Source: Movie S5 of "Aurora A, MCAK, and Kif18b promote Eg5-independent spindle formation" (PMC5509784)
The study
The authors study how human cells build a bipolar mitotic spindle when the motor protein Eg5 is inhibited, using a genome-wide siRNA screen and follow-up work on individual proteins, including the kinesin Kif15 and the kinase Aurora A.

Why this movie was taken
It belongs to a set of three (S5-S7) comparing GFP-tagged mouse Kif15 with versions changed at one site, serine 1169. This one is labelled GFP-Kif15 and is the unmutated (wild-type) protein, expressed in human U2OS cells by transfection. There is one panel and one channel, the GFP-Kif15 signal. The display appears to be inverted greyscale (darker = more GFP), judged from the frames and not stated. The printed clock runs from 0 to 120 min in 31 frames, consistent with the stated 4 min interval. Methods give a 20x objective and z-stacks at 2.5 µm steps; whether frames are projections is not stated. No scale bar is given, and any drug treatment of this cell is not stated.

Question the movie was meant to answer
Where in the cell is GFP-Kif15 found over time, and does its distribution change as the cell goes through division?

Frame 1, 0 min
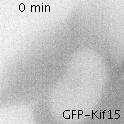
This U2OS cell is in interphase, or not later than very early prophase, and it holds its GFP-Kif15 in the cytoplasm and largely outside the nucleus. The motor is spread diffusely through a flattened, extended cell body, around a large, smooth-edged oval with much less signal. That oval is most likely the nucleus with its envelope intact, since a protein this large cannot diffuse through nuclear pores; without a DNA marker this is an inference. No filaments, paired poles or spindle are resolved, so most of the motor is probably soluble, although a 20x objective could miss sparse microtubule binding.

Kif15 is a plus-end-directed kinesin-12. In other work it binds spindle microtubules during mitosis, with help from TPX2, and crosslinks them, particularly in bundles such as kinetochore fibres. Eg5 normally pushes the spindle poles apart by sliding antiparallel microtubules; when Eg5 is inhibited, Kif15 can help to maintain, or if abundant to build, a bipolar spindle.

The movie asks when the motor moves from the cytoplasm to the spindle, and serves as the wild-type reference for the serine 1169 variants. That site is presumably a candidate for phosphorylation, perhaps by Aurora A, that could control this recruitment.

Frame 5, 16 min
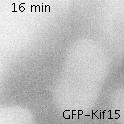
The cell still keeps GFP-Kif15 in the cytoplasm and out of the nucleus, so 16 minutes have brought no recruitment to a visible spindle. The nuclear region stays a large, signal-poor oval, which suggests that the envelope is still a working barrier. Its border has become less distinct along one upper flank, but the motor has not filled the interior as it would be expected to after envelope breakdown. Thinner cytoplasm there or a slight change of focus could explain the softer border.

What does change is the position of the nucleus. It slides toward the upper tip of the cell by up to a tenth of its length and turns slightly toward upright, so the cytoskeleton is probably pushing or pulling on its envelope. The broad-side cell margin stays almost where it was.

On the opposite side, a rounded paler area has appeared from about 8 min beyond the narrow strip of cytoplasm. It keeps clearly more signal than the cell-free space elsewhere, so it is not a bare gap left by a retracting margin. Thin cytoplasm, or the nucleus of a neighbouring cell that also makes GFP-Kif15, would fit better. Nothing here yet points to mitotic rounding.

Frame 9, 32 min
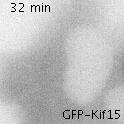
The cell is still keeping GFP-Kif15 in the cytoplasm at 32 min, so the envelope is probably still intact and mitotic recruitment has not begun. The nuclear region remains a signal-poor oval, its lower end now clearly enclosed by cytoplasm, and no pole or filament stands out. This supports reading the softer border at 16 min as thickness or focus rather than early envelope breakdown.

The nucleus keeps shifting gradually within the cell and turns by about another 10 degrees, while the cytoplasm on its broader side now looks fuller and the signal-poor gap on that side has shrunk a little. In other cultured cells, dynein and actin pulling on the envelope through LINC complexes move and rotate nuclei. Something similar is plausible here, although a small drift of the cell or focus could contribute.

The rounded pale area on the opposite side has grown clearer and now holds nearly the same signal as this cell's own nucleus, still well above cell-free space. It is probably the nucleus of a neighbouring interphase cell that also keeps GFP-Kif15 in its cytoplasm. The cell itself remains extended, so ordinary interphase shape change explains its outline.

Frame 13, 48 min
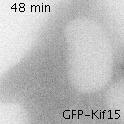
The cell still holds GFP-Kif15 in the cytoplasm, so at 48 min it is probably still in interphase or no later than prophase. The motor has not entered the signal-poor nucleus or gathered at poles or filaments, which argues that the envelope is still a barrier.

The nucleus keeps moving: it turns by perhaps 15 degrees up to 44 min, swings part of the way back by 48 min, and shifts away from the cytoplasm at its lower end, mostly by about 40 min, leaving a thicker layer of motor-containing cytoplasm there. The nearby cell margin hardly moves, so this is a real displacement inside the cell rather than drift alone, and a turn that reverses fits competing cytoskeletal forces on the envelope.

On its broad side the cell gradually draws in its upper margin, turning a concave edge into a nearly straight one. Actomyosin contraction with loss of adhesion could do this, either in ordinary motility or ahead of mitotic rounding. The cell is still extended, so retraction alone does not show that it is entering mitosis.

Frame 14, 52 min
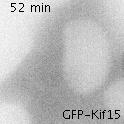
The cell still keeps GFP-Kif15 in the cytoplasm at 52 min, with no visible spindle recruitment. The motor now outlines the upper end of the nucleus more completely, and the signal-poor interior does not clearly fill, so the nuclear envelope is probably still a barrier.

The nucleus moves only a little. Within these 4 min it shifts toward the broad side of the cell by less than a tenth of its width and straightens by just a few degrees, continuing the swing back that began after 44 min. Motor-containing cytoplasm widens slightly on the opposite flank. Uneven dynein or actin forces on the envelope could do this, although a small focus change could sharpen the upper rim.

The clearer change is at the cell edge: the lower part of the broad-side margin draws in, while its upper part stays put. The rounded pale body on the opposite side, probably a neighbour's nucleus, does not change, so this is retraction of the cell rather than drift. The cell remains extended, so this is not yet mitotic rounding.

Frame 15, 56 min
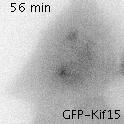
The cell has entered prometaphase. Between 52 and 56 min its nuclear envelope lost its barrier function, and GFP-Kif15 flooded the former nucleus, so the signal-poor oval is gone. The cytoplasm on the broad side became paler, as expected if the motor is diluted into that space and partly captured by microtubules, though cell thickness may contribute.

The motor is already concentrating in two foci, the lower one stronger, on the broad-side flank of the former nucleus and about half its length apart. These are probably separated spindle poles with Kif15 on the dense microtubules around them; without a centrosome marker this is an inference. Weaker patches reaching inward from them probably mark early spindle microtubules among the chromosomes. Recruitment within 4 min of losing the barrier fits release of nuclear TPX2, known from other work to help Kif15 bind, along with mitotic phosphorylation.

The broad-side margin has also retracted. The cell was therefore probably already in prophase at 52 min, making the earlier retraction more likely pre-mitotic.

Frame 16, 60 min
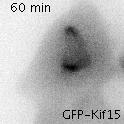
The cell is building a bipolar prometaphase spindle, and GFP-Kif15 is loading onto it quickly. Within 4 min both foci have become much stronger and have broadened into short bars, the lower one still richer. A continuous zone of motor now joins them across the former nuclear region, which supports reading the foci as spindle poles. The cytoplasm pales at the same time, as expected if microtubules capture soluble motor, although thinning at the cell edges may contribute.

The poles stay about as far apart as at 56 min, so this interval adds microtubules and motor between poles that had already separated. Whether Eg5, Kif15 or both hold them apart cannot be told here. The lower pole has moved inward, and the spindle bulges on the side away from the broad cytoplasm, probably because microtubules are still arching around unaligned chromosomes. No chromosome marker tests this.

The broad-side margin retracts further, fitting mitotic rounding.

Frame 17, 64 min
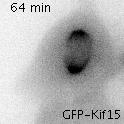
The cell has turned its lopsided prometaphase spindle into a nearly symmetric bipolar one within 4 min. Both poles have shifted away from the broad cytoplasm, the upper one most, and now cap opposite ends of an oval instead of sitting along one flank. The one-sided bulge is largely gone, which supports the earlier view that it was a transient stage. The poles stay about as far apart as before, so the spindle is reorganising without lengthening.

GFP-Kif15 keeps accumulating, most obviously at the upper pole, which has nearly caught up with the lower. The motor forms caps that fan inward, as on converging half-spindle microtubules, and is weaker at the middle, where chromosomes are probably gathering. For a plus-end-directed motor, this polar bias probably reflects dense microtubules and TPX2 there, perhaps with poleward flux; walking alone would not predict it.

The lower half-spindle still has a stronger arm on one flank, so alignment may be incomplete. The upper cell margins draw in further, fitting continued rounding.

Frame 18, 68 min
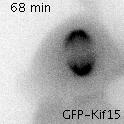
The cell now has a more symmetric, metaphase-like spindle, with GFP-Kif15 enriched in two facing crescents. The upper crescent has strengthened and widened most, while the lower half-spindle now has arms on both flanks, so the one-sided arm seen at 64 min was transient. This fits microtubules bundling into two balanced half-spindles, with Kif15 probably joining the growing kinetochore fibres. The motor-poor middle has become a clearer band across the spindle, as expected if chromosomes are gathering there, though no DNA marker confirms a plate.

The lower pole swings further from the broad cytoplasm while the upper one barely moves, turning the axis by roughly 10 to 15 degrees. Cortical dynein pulling on astral microtubules could do this. The poles separate only slightly, within measurement uncertainty, so opposing forces appear nearly balanced and anaphase elongation is not evident.

The upper broad-side margin curves more smoothly, consistent with continued rounding.

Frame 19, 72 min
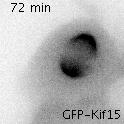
The cell is rotating its metaphase-like spindle. In 4 min the lower pole swings toward the broad cytoplasm and the upper pole swings the opposite way, turning the axis by roughly 35 degrees and reversing the smaller turn seen before 68 min. The poles move in opposite directions while the broad-side margin hardly changes, so this is rotation within the cell, not drift. The thin upper tip of the cell draws in, so rounding continues. Shifting dynein pulls on astral microtubules at the cortex are the likely cause of the turn, though asters are not resolved here.

The poles stay about as far apart, and the motor-poor middle persists, so there is still no sign of anaphase elongation. GFP-Kif15 remains strongly polar, but its balance has shifted: the upper crescent now runs far down the flank away from the broad cytoplasm and thins on the other, while the lower one is more compact. The spindle is thus less symmetric than at 68 min. Uneven microtubule bundles could explain this, as could tilt out of the focal plane.

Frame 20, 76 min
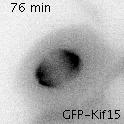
The cell is both moving and turning its spindle, and more vigorously than before. In 4 min the whole spindle travels toward the broad cytoplasm and somewhat downward, by over half its own length, while its axis turns roughly another 30 degrees in the same direction as the previous turn. The cell body follows part of the way: its broad-side margin moves out and its upper margin draws in, each by roughly a third to a half of the spindle's travel. The pale body beside it, probably a neighbour's nucleus, stays in place, so the field has not drifted. The cell is therefore reshaping as it rounds, and the spindle also moves within it, ending more centrally. Net pull from cortical dynein on astral microtubules probably adds to the movement of the cell body.

The poles remain about equally far apart and the motor-poor middle persists, so the spindle moves as a unit and is still metaphase-like, without evident anaphase elongation. GFP-Kif15 stays concentrated toward the poles. The upper crescent's long flank arm has shortened into a compact cap, while the lower cap has spread into a thinner arc. The asymmetry at 72 min was therefore transient, consistent with changing spindle tilt or bundle arrangement.

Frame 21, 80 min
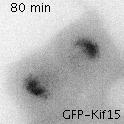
The cell has entered anaphase. Between 76 and 80 min its two GFP-Kif15 caps move apart in opposite directions, and their separation grows by about 80% after staying nearly constant since 56 min. The axis turns by less than 10 degrees, so elongation has replaced the earlier rotation. Sister chromatids have presumably separated after APC/C activated separase, although chromosomes are not labelled. Antiparallel sliding at the midzone and dynein pulling at the cortex probably drive the poles apart, and Kif15's own contribution cannot be told here.

GFP-Kif15 stays at the poles as smaller, paler, inward-facing crescents, while only weak, diffuse signal lies between them. This fits shortening kinetochore fibres, with some motor perhaps released as Cdk1 activity falls; defocus could also contribute. No strong midzone band forms, so the motor is not visibly accumulating on the overlapping plus ends.

The cell lengthens along the spindle axis and its upper flank flattens, but no clear cleavage furrow is visible yet.

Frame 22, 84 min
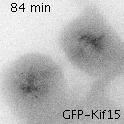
The cell is in cytokinesis. Within 4 min a deep cleft has split the cytoplasm between the two poles, leaving two rounded daughters, each with one GFP-Kif15 crescent. A RhoA-driven actomyosin ring, positioned by the anaphase midzone, probably made this cut. The deeper part of the pale gap keeps weak signal rather than dropping to cell-free level, so thin cytoplasm, perhaps a neighbour's, probably lies there. No intercellular bridge or motor-rich midbody is resolved in it, so abscission cannot be judged.

The poles move apart by roughly another 15%, much less than in the previous interval, so most of the elongation came before the deep cleft appeared.

GFP-Kif15 is leaving the poles: both crescents become paler and more ragged, while the surrounding cytoplasm gains some signal. This fits spindle disassembly and falling Cdk1 and Aurora A activity weakening the motor's microtubule binding, and supports the motor release suggested at 80 min, although rounder, thicker daughters or defocus could contribute. A faint patch on each daughter's cleft-facing side may be motor on residual midzone microtubules or simply thicker cytoplasm. Reformed nuclei are not clearly visible.

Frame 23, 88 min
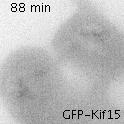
The daughters are dismantling what remains of their spindle halves and returning GFP-Kif15 to the cytoplasm. In 4 min both crescents nearly vanish, leaving a thin, broken arc in the upper daughter and a small polar patch in the lower, while the surrounding cytoplasm becomes much more even. Defocus could fade them too, but loss from both daughters at once favours real release. With mitotic kinase activity falling, the motor probably loses affinity for the disassembling microtubules; degradation may contribute but cannot be measured here.

The daughters also broaden, and their upper margins advance and narrow the gap between them. This fits re-spreading as adhesions re-form after mitosis. The polar remnants sit roughly 15 to 20% farther apart, probably carried outward with the daughters.

A small paler area under the upper arc may be chromatin or a nucleus re-forming and excluding the motor, but its border is too vague to be sure. The faint cleft-facing patches persist without sharpening into a midbody, so abscission remains unresolved.

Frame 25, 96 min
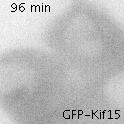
The daughters are completing mitotic exit, and GFP-Kif15 is returning to a cytoplasmic, interphase-like distribution. The upper daughter's thin arc is reduced to a trace by 92 min and is no longer distinct at 96 min. The lower polar patch loses its sharp core and becomes a broad smudge, which may be residual motor near the centrosome or simply thicker cytoplasm beside the nucleus.

Each daughter now has a paler interior partly bordered by motor-richer cytoplasm, clearest in the lower one, where the pale zone emerges by 92 min and widens. These are probably nuclei whose resealed envelopes exclude the motor, which strengthens the tentative reading at 88 min. Their borders remain vague, so thinning cytoplasm could contribute.

The daughters also keep spreading: the upper one's side margin advances, and the pale gap between them largely fills, probably as their edges meet or overlap. The cleft-facing patches fade without a motor-rich midbody appearing, so abscission still cannot be judged.

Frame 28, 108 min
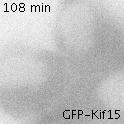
The daughters are settling into interphase, with GFP-Kif15 cytoplasmic again and increasingly absent from what are probably growing nuclei. Each pale interior widens and clears steadily through 100 and 104 min. The lower daughter's is the clearer, bordered below and toward its sister by motor-richer cytoplasm. This strengthens the reading at 96 min: chromatin decondenses and nuclear import swells the nucleus, while the resealed envelope keeps the large motor out. Outlines are still incomplete, however.

The motor-containing rims over the lower nucleus and along the upper daughter's flank facing the open gap fade by 108 min until they no longer stand out from the pale interiors, though both stay above cell-free level. The cytoplasm there is probably thinning as the cells flatten, which could exaggerate the pale areas, as could defocus.

The lower polar smudge evens out into a broad cytoplasmic zone, so no distinct polar pool remains. Not all of that zone need belong to the daughters. The rounded pale body beside it has held nucleus-level signal right through the division, so a neighbouring interphase cell probably supplies part of it, and a faint paler seam now crosses the zone, perhaps a border between cells. No motor-rich midbody appears, and contact, overlap and an unsevered bridge between the daughters cannot be distinguished.

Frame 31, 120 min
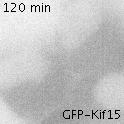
The daughters keep GFP-Kif15 in the cytoplasm and show no new filament or pole recruitment, as expected for early G1. The motor lies in one broad, fairly even band beside the two pale interiors. Part of that band probably belongs to a neighbouring interphase cell: the rounded pale area enclosed by it has held nucleus-level signal since before this cell entered mitosis, and now shows more fully as it moves into view. Borders between the cells, and any bridge or midbody between the daughters, remain unresolved.

The rims on the side of the open gap have become hard to see, so the outlines of the two pale interiors are incomplete there. Both nevertheless keep more signal than the cell-free gap, and the base of the cytoplasmic ridge between them persists. They are therefore still best read as nuclei that exclude the motor, lying beneath and beside very thin, flattened cytoplasm, although thin lamella without a nucleus could look similar without a DNA marker.

Over the whole movie, Kif15 stays cytoplasmic until envelope breakdown, concentrates toward the poles for roughly 24 min, then disperses from anaphase onward. The neighbour's nucleus stays pale throughout, so the change belongs to the dividing cell and not to the imaging. That reversible cycle fits mitosis-specific control, though this wild-type cell alone cannot test serine 1169.

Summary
Kif15 is a plus-end-directed kinesin that binds spindle microtubules, in other work with TPX2's help, and can support bipolarity when Eg5 is inhibited. From 0 to 52 min this cell kept GFP-Kif15 diffuse in the cytoplasm and out of the nucleus, which turned and shifted while the cell margin partly retracted. By 56 min the nuclear barrier had failed, and the motor was concentrating at two foci, probably already separated poles. It loaded rapidly over 60–68 min, forming facing caps on a metaphase-like spindle whose pole spacing stayed nearly constant. The spindle rotated and moved at 72–76 min. At 80 min the poles separated abruptly, marking anaphase, and by 84 min a deep cleft divided the cell. The caps faded at 84–88 min and were essentially gone by 96 min, as the daughters respread. By 120 min the motor was cytoplasmic again, probably because spindle microtubules had disassembled and mitotic kinase activity had fallen. Pale, probably reformed nuclei emerged from about 92–96 min, with incomplete outlines; abscission was not resolved. A neighbouring cell, probably in interphase, kept a pale nucleus beside the dividing cell and likely contributes to the cytoplasm seen between and below the daughters.

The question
The movie answers both parts clearly for this cell at coarse resolution. GFP-Kif15 is cytoplasmic and excluded from the nucleus before mitosis (0–52 min), enriched on the spindle toward its poles from 56 min, strongest at 64–76 min (where the display clips at the brightest points), and weaker but still polar in anaphase (80 min). It disperses during cytokinesis (84–88 min) and is cytoplasmic by 96–120 min. No strong midzone or midbody accumulation is visible. Only partly answered are which microtubules it binds and its position relative to chromosomes and centrosomes, since neither is labelled. One wild-type cell cannot show the role of serine 1169, Aurora A or Eg5.

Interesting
First, this plus-end-directed motor collects toward the poles, where minus ends are concentrated, and does not visibly mark the anaphase midzone. In other work human Kif15 is reported spread uniformly along kinetochore fibres (PMC3965211), so the polar bias here is notable. TPX2, which stops Kif15 stepping in vitro (PMC3965211), could hold it there; poleward flux, microtubule density or the transfected mouse protein could also explain it. The pattern is clear; the cause is a guess. Co-imaging tubulin and TPX2, with photobleaching and TPX2 depletion, would test it.

Second, the spindle turns roughly 65 degrees and moves over half its length at 68–76 min, partly carried by the reshaping cell body, and the division axis then roughly follows the long cytoplasmic band seen at 0 min. The cell may retain its earlier orientation through adhesions or retraction fibres that guide cortical dynein. The motion is convincing, the link tentative. Micropatterned substrates, LGN or dynein depletion and many cells would test it.

Third, polar enrichment falls by more than half as anaphase begins, between 76 and 80 min, while clear caps remain. Falling Cdk1 or Aurora A activity may release Kif15, but shortening or loss of the microtubules themselves, which are not labelled, or defocus could do the same. Ratio imaging against tubulin, with acute kinase inhibition in metaphase, would separate these.

